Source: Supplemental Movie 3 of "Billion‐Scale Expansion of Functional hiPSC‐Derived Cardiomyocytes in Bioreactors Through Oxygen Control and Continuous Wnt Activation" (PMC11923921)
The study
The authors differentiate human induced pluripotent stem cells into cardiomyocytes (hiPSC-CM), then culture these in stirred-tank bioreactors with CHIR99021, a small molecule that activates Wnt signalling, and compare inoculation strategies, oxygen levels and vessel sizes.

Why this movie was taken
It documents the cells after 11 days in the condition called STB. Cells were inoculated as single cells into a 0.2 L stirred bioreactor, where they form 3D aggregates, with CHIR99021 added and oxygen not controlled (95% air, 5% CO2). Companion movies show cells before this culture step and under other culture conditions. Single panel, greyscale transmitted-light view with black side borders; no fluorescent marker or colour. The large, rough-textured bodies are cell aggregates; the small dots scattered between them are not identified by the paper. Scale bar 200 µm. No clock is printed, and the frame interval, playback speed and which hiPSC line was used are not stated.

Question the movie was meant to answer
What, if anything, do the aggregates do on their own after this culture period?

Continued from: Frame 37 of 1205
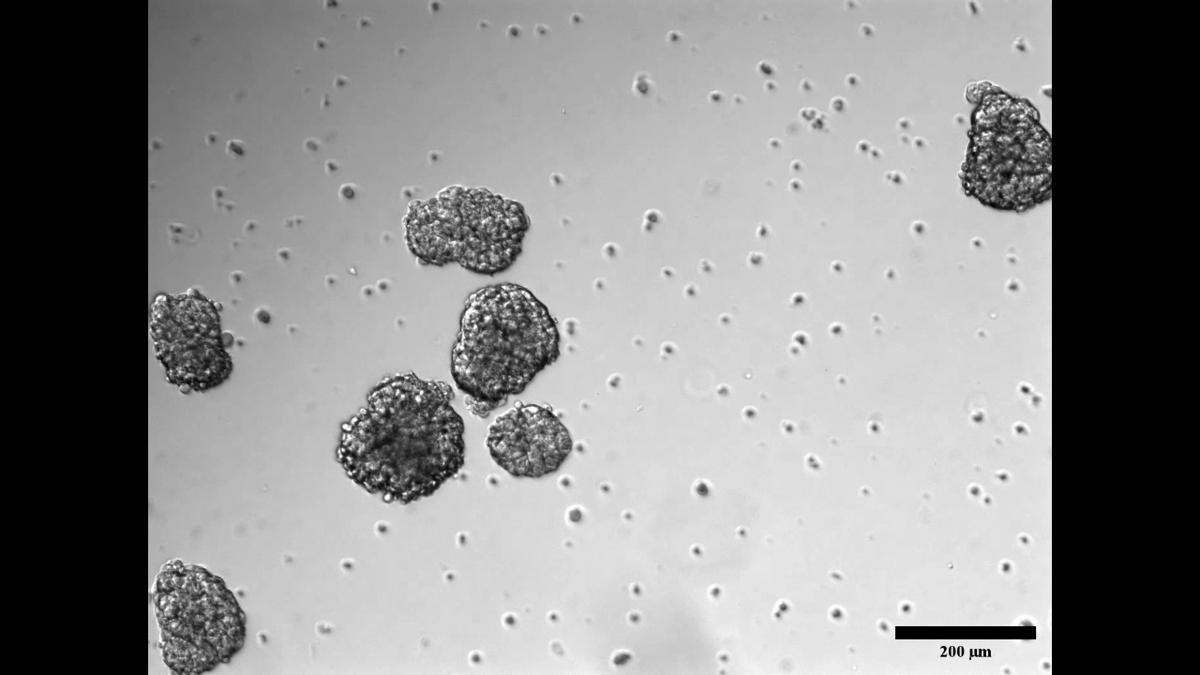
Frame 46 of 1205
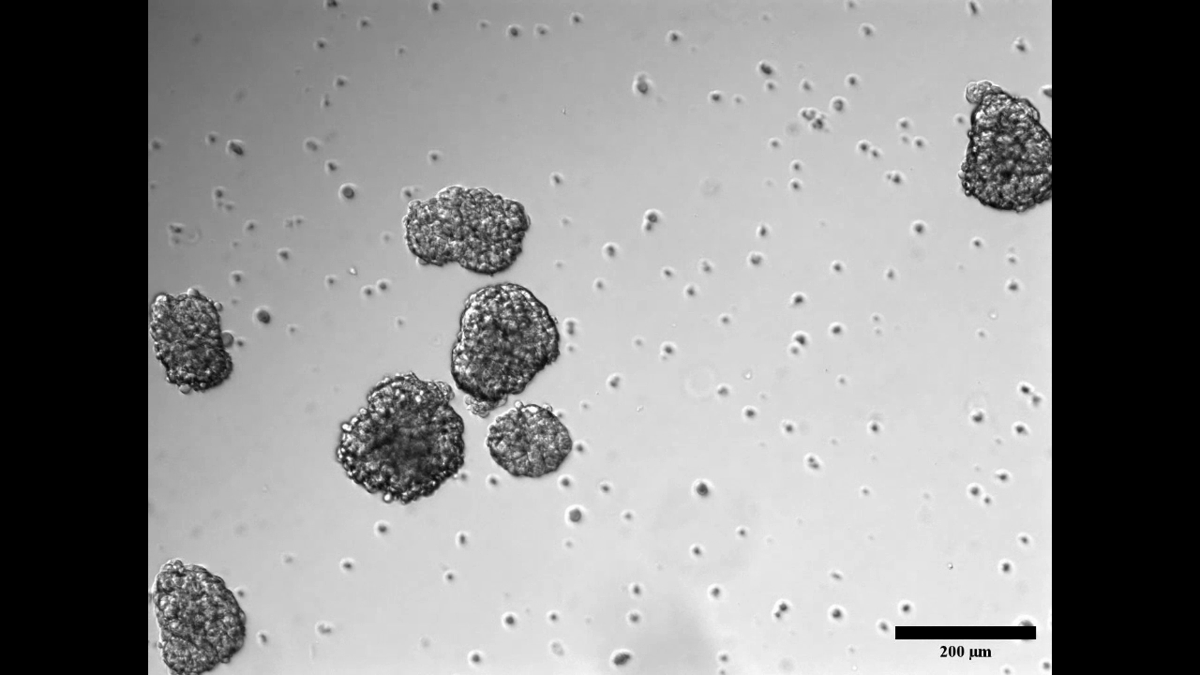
The two-lobed aggregate has reached its resting shape by frame 46. Compared with the start of the movie, its larger lobe's free rim sits up to about 2 µm further out and the dark crease is gone. This completes the relaxing half of one contraction; the shortening itself happened before the recording began, so a second cycle is needed to show a repeating beat.

The darkest aggregate keeps its span and the bright rounded cells on its left and lower rim, and the waisted aggregate keeps its length and the cell on its flank. Faint differences in the darkest aggregate's internal texture come without a coordinated inward shift of its rim cells, so they are not evidence of a beat. The settled dots beside the two-lobed aggregate were barely disturbed by its relaxation, so its force is too small, or its movement too slow, to jostle loose particles through the fluid.

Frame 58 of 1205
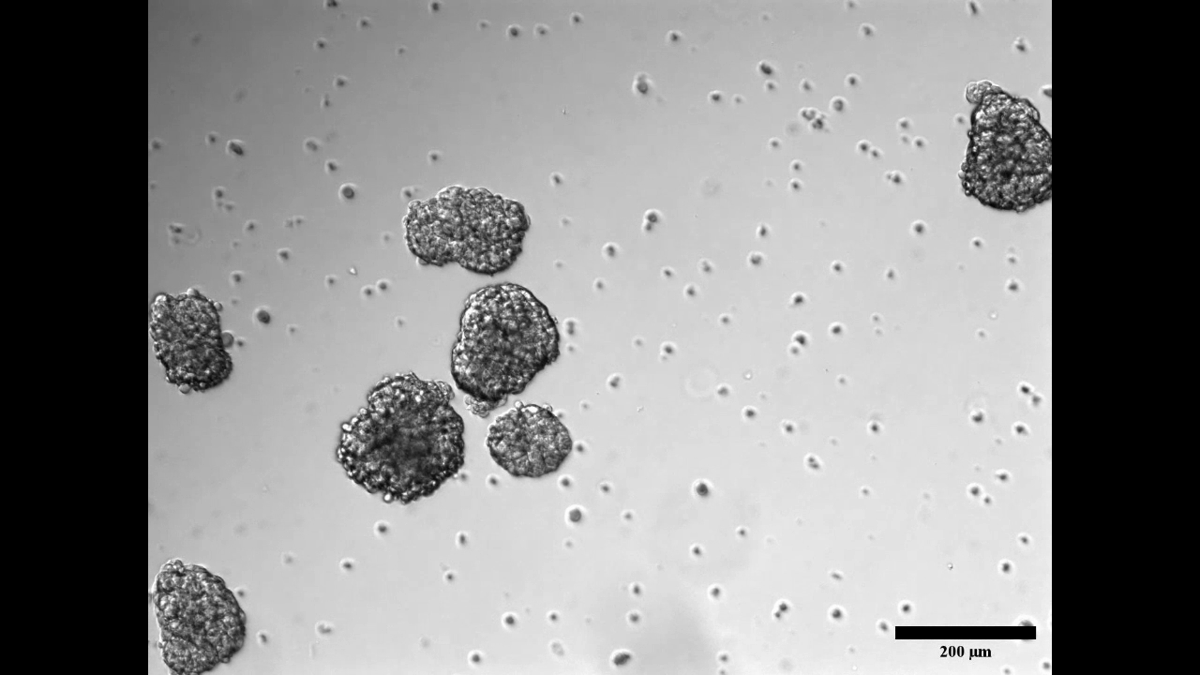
All the aggregates are quiet between frames 46 and 58, including the two-lobed one, which holds the relaxed shape it has just reached. The waisted aggregate keeps its length, its waist and the rounded cells on its flank and lower tip, while the darkest aggregate keeps its rim cells and the dark folds of its interior. Nearby settled dots hold still as well, so drift is not cancelling out a small pull.

For the two-lobed aggregate, this is probably diastole: the pacemaking cells would be drifting back toward threshold with the sarcomeres disengaged. The other aggregates have not yet been seen to change shape, so for them a long pause, weak shortening and no firing all remain possible. Aggregates without visible contact would probably pace themselves independently, so their first beats need not come together.

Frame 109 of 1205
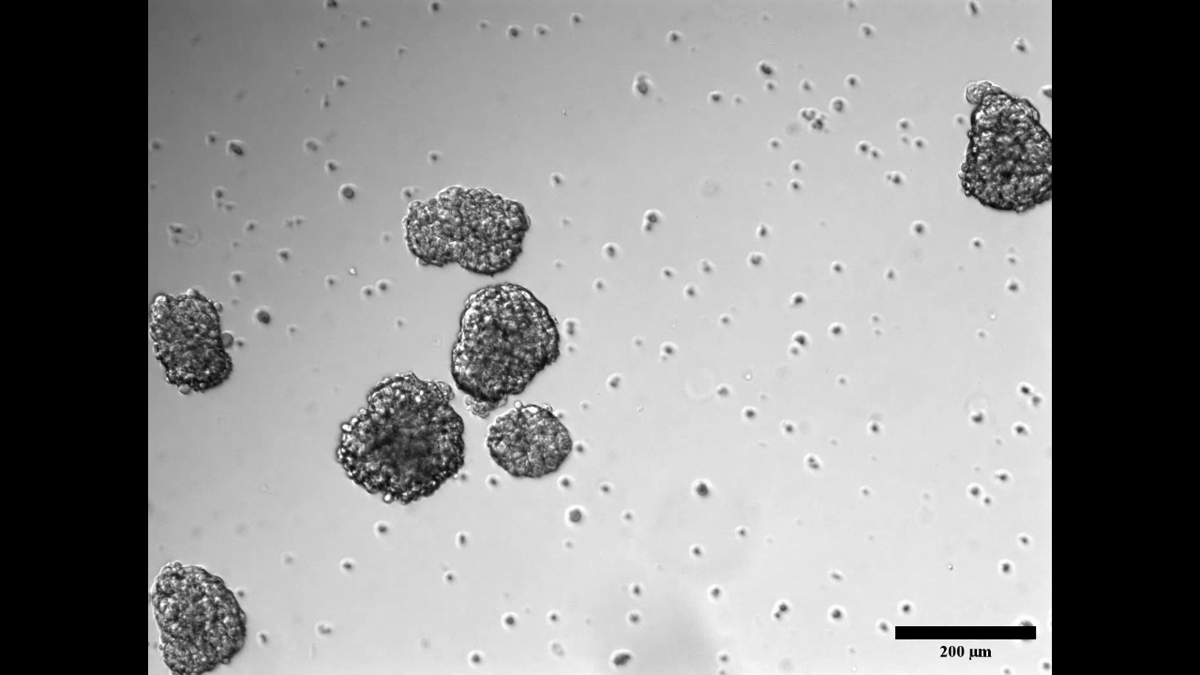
The aggregate cut off by the lower corner of the field is contracting. From about frame 100 its upper rim pulls inward by 2 to 3 µm, and by frame 109 it is close to its most shortened shape. The rounded cells at its tip move with the tissue beneath them, while the dot beside its flank stays put. Cells across the upper part of the aggregate move together, which fits gap junctions spreading one depolarisation and cadherin junctions pooling the pull. It shortens within about ten frames.

The two-lobed aggregate stays relaxed throughout, so the two are not contracting together. Each probably carries its own pacemaking cells. The darkest aggregate keeps its ragged rim and dark interior folds, the waisted aggregate keeps the round cell on its flank, and the central neighbours hold their gaps, so no contraction is resolved in any of these.

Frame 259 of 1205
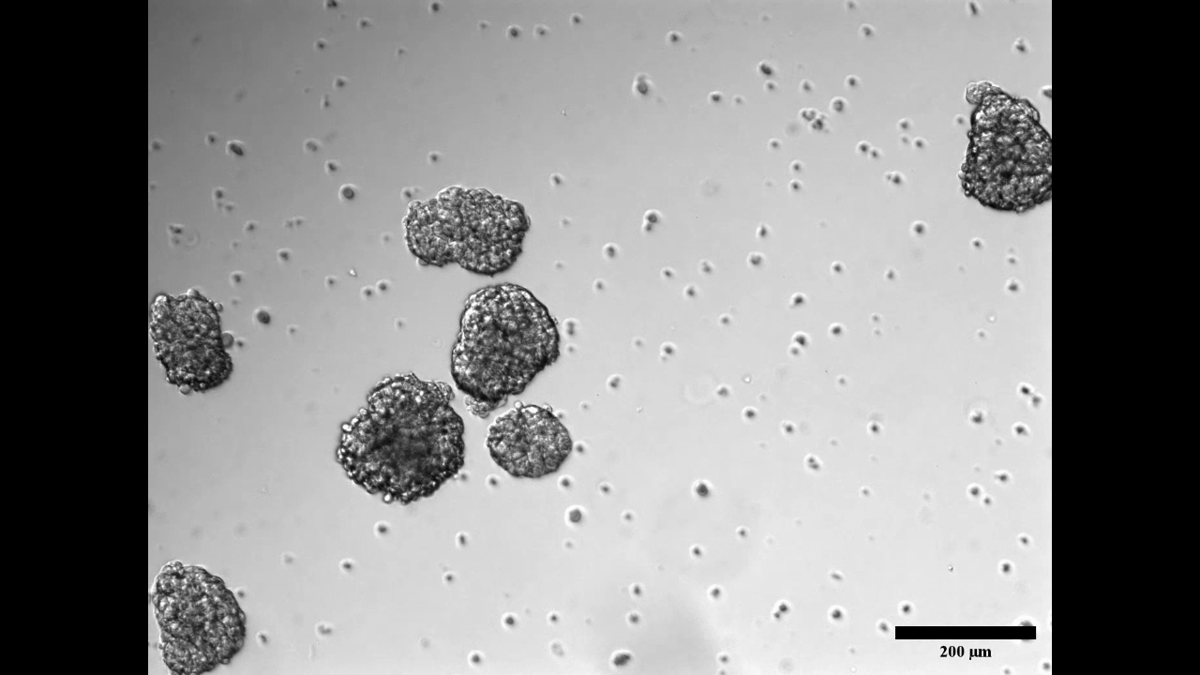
Two aggregates now show complete, spontaneous beats. The aggregate at the lower corner relaxes by about frame 127, then contracts again near 241, peaks near 253 and is releasing at 259. Its two onsets are about 135 frames apart.

The two-lobed aggregate also contracts, starting near frame 170, peaking near 187 and back at rest by about 217. The dark crease from the opening frames returns, and the larger lobe pulls toward the cleft by 1 to 2 µm while the smaller lobe is carried about half a micrometre in the same direction. The larger lobe therefore does most of the shortening, and its cells pull together, as coupled cardiomyocytes do. Shortening is quicker than release, as expected when calcium arrives fast and is cleared more slowly.

The two aggregates beat at different moments, so each probably has its own pacemaker. The darkest aggregate, its close neighbours and the waisted one show no resolved beat.

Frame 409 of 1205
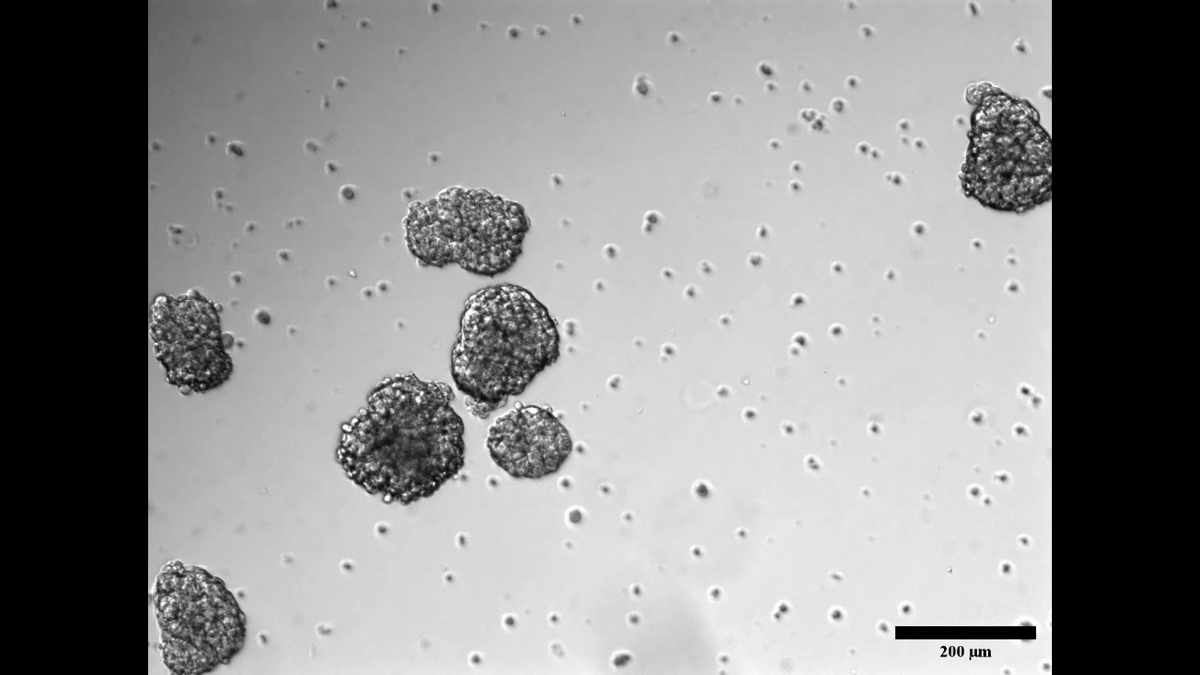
The two-lobed aggregate beats again, while the one at the lower corner falls silent after its last relaxation. The two-lobed aggregate starts to shorten near frame 355, peaks near 373 and is at rest by about 391. This onset comes about 180 frames after the last one. The same crease and the same inward pull of the larger lobe return, so the same cells probably lead each time, paced by a steady drift to threshold.

The corner aggregate relaxes by about frame 268 and does not contract again by 409, already longer than the roughly 135 frames between its first two beats. Its pacemaking cells may be slower to reach threshold this time, or a depolarisation may have failed to produce or spread a contraction; movement alone cannot tell these apart.

The darkest aggregate, its close neighbours and the waisted one show no resolved contraction. Weak shortening from sparse or disordered sarcomeres, or no firing, fits them.

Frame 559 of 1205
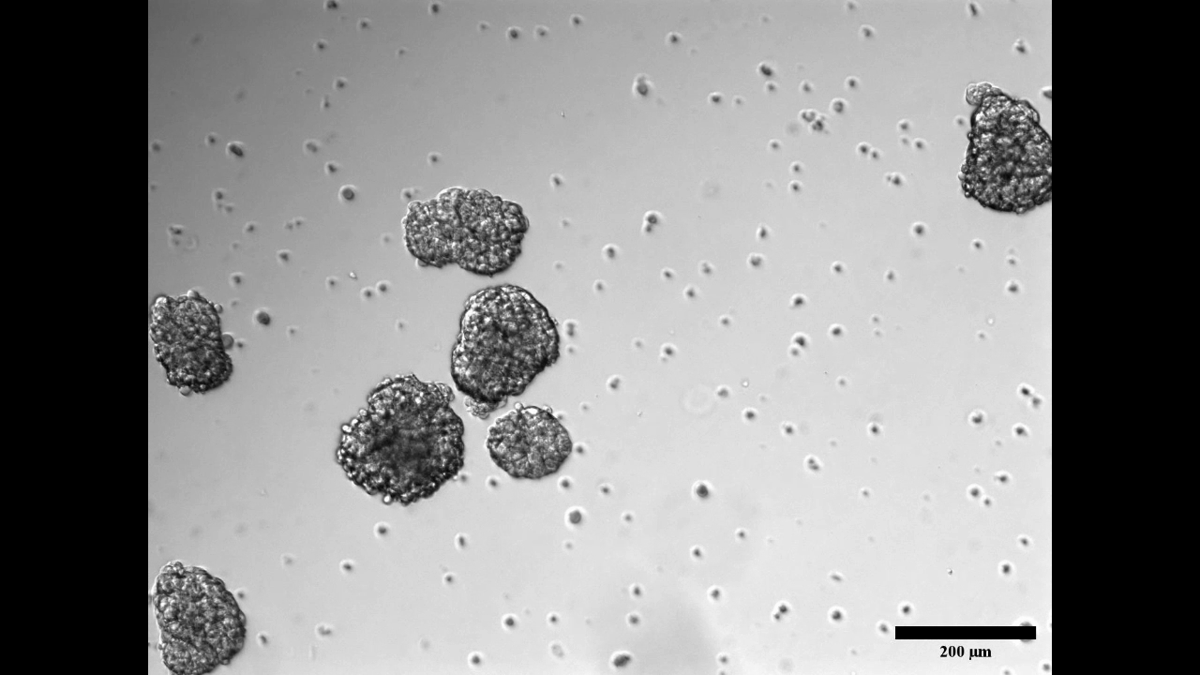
Both active aggregates beat in this interval. The one at the lower corner ends its long pause with a contraction that starts near frame 460 to 466, peaks near 472 and is over by about 487. Its onset comes some 225 frames after the one before, so its rhythm is not fixed, yet the beat is as large as before. Excitation was therefore probably delayed rather than the contractile machinery weakened.

The two-lobed aggregate begins to shorten near frame 535, peaks near 550 and is still mostly contracted at 559, with the dark crease back and the larger lobe drawn toward the cleft. This onset comes about 183 frames after its last, which fits steady pacemaking.

Near frame 526 everything in the field, dots included, jolts by about a micrometre; that is stage movement, not a beat. The darkest aggregate, its neighbours and the waisted one show no contraction of their own.

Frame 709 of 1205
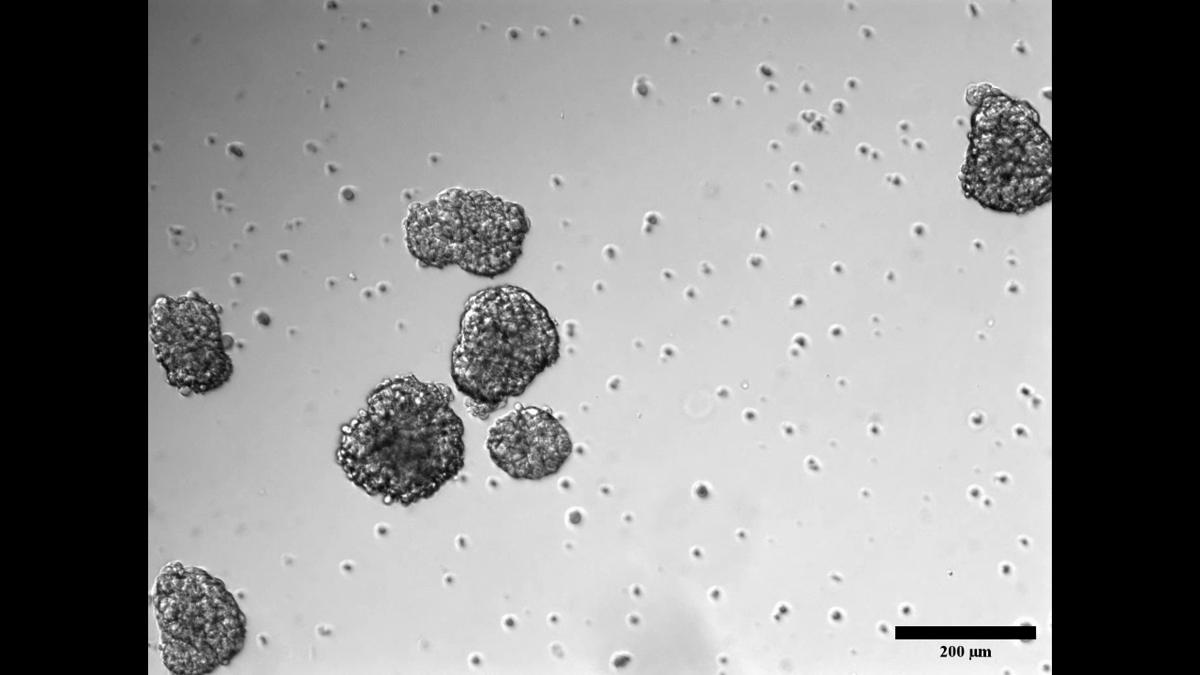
The two-lobed aggregate finishes relaxing and then rests, while the one at the lower corner beats in that pause. In the two-lobed aggregate the crease fades and the larger lobe's rim moves back out by 1 to 2 µm, reaching rest by about frame 577. It stays relaxed through 709, a long diastole in which pacemaking cells would be drifting back to threshold.

The corner aggregate starts to contract near frame 601 to 607, peaks near 610 and is relaxed by about 628. This comes about 141 frames after its previous beat, close to its first interval, so its usual rhythm has returned after the long pause. Its contraction is also briefer than the two-lobed aggregate's, lasting roughly half as many frames. The two bodies thus differ in both pace and contraction time, perhaps from different cell mixtures, maturity or stiffness.

The darkest aggregate, its close neighbours and the waisted aggregate show no resolved contraction.

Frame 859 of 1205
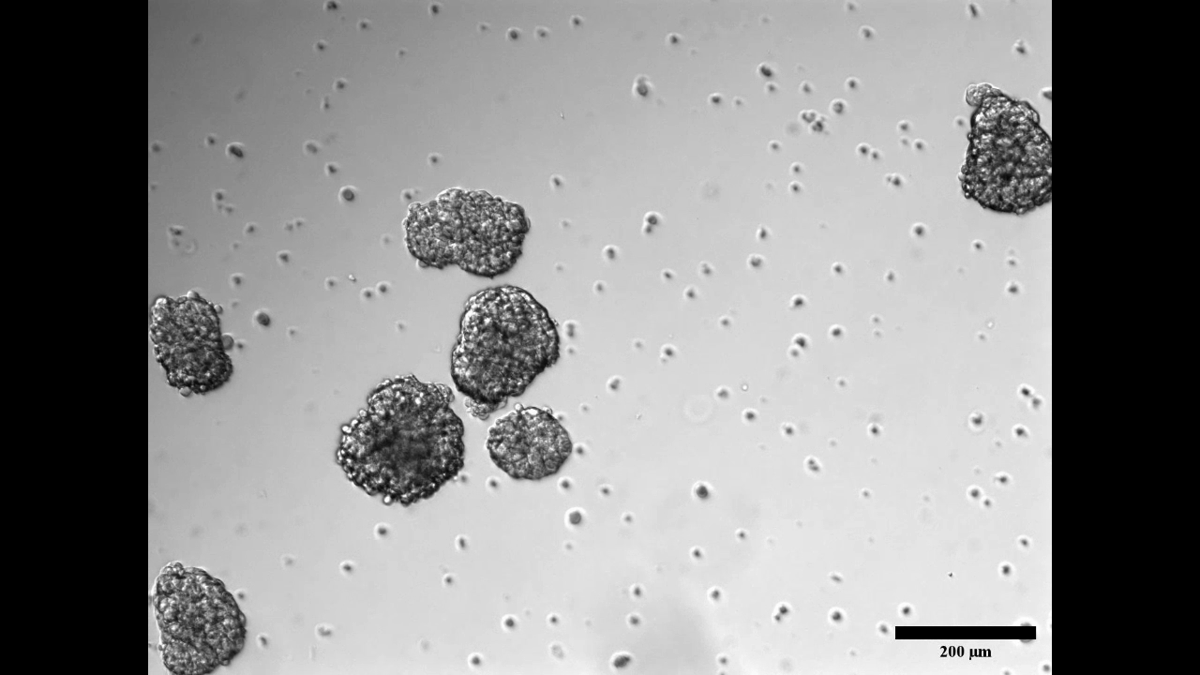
Both active aggregates beat, partly overlapping in time but not starting together. The two-lobed aggregate begins to shorten near frame 718, peaks near 736 and is relaxed by about 757. The dark crease returns and the larger lobe pulls toward the cleft, as in its earlier beats. The onset comes about 183 frames after the last, so its rhythm is holding.

The aggregate at the lower corner starts near frame 745, peaks near 754 and is relaxed by about 775, some 141 frames after its previous beat. It begins while the two-lobed aggregate is already releasing. Their different intervals argue that this overlap is chance, with no shared pacemaker.

The darkest aggregate, its close neighbours and the waisted one show no resolved contraction. A brief shift near frame 805 moves the dots and every aggregate together, so it is not a beat. At least some cells therefore keep excitation and contraction working after CHIR99021 culture.

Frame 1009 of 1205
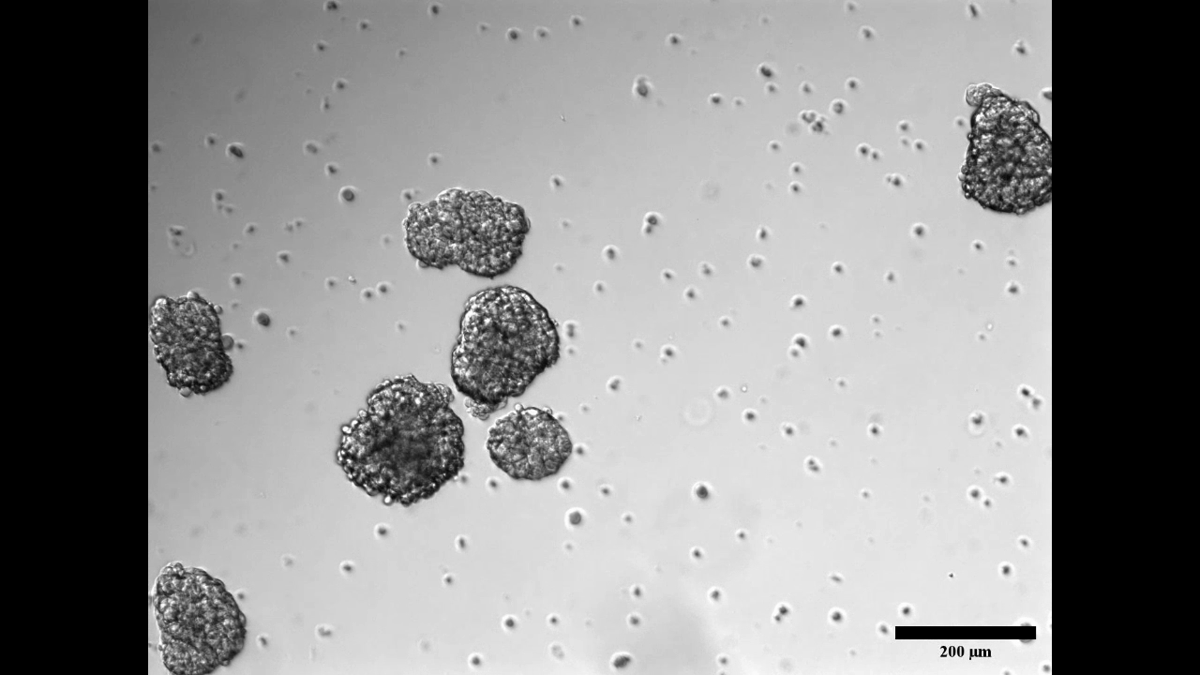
The two active aggregates beat almost together this time. The one at the lower corner starts to contract near frame 880 to 886, peaks near 889 and is relaxed by about 910. The two-lobed aggregate starts near 889, peaks near 901 and is relaxed by about 925, with its dark crease and inward pull of the larger lobe returning as before.

This near coincidence is not synchrony. In the previous pair the two-lobed aggregate led; now the corner one does, so their phases are sliding past each other. That is what two independent pacemakers with different intervals would do: about 138 frames for the corner aggregate here, and about 168 for the two-lobed one, a little shorter than its earlier 180 or so. Small variation of this kind is usual in spontaneously beating hiPSC-CM.

The darkest aggregate, its close neighbours and the waisted one show no resolved contraction, so visible beating is uneven between aggregates.

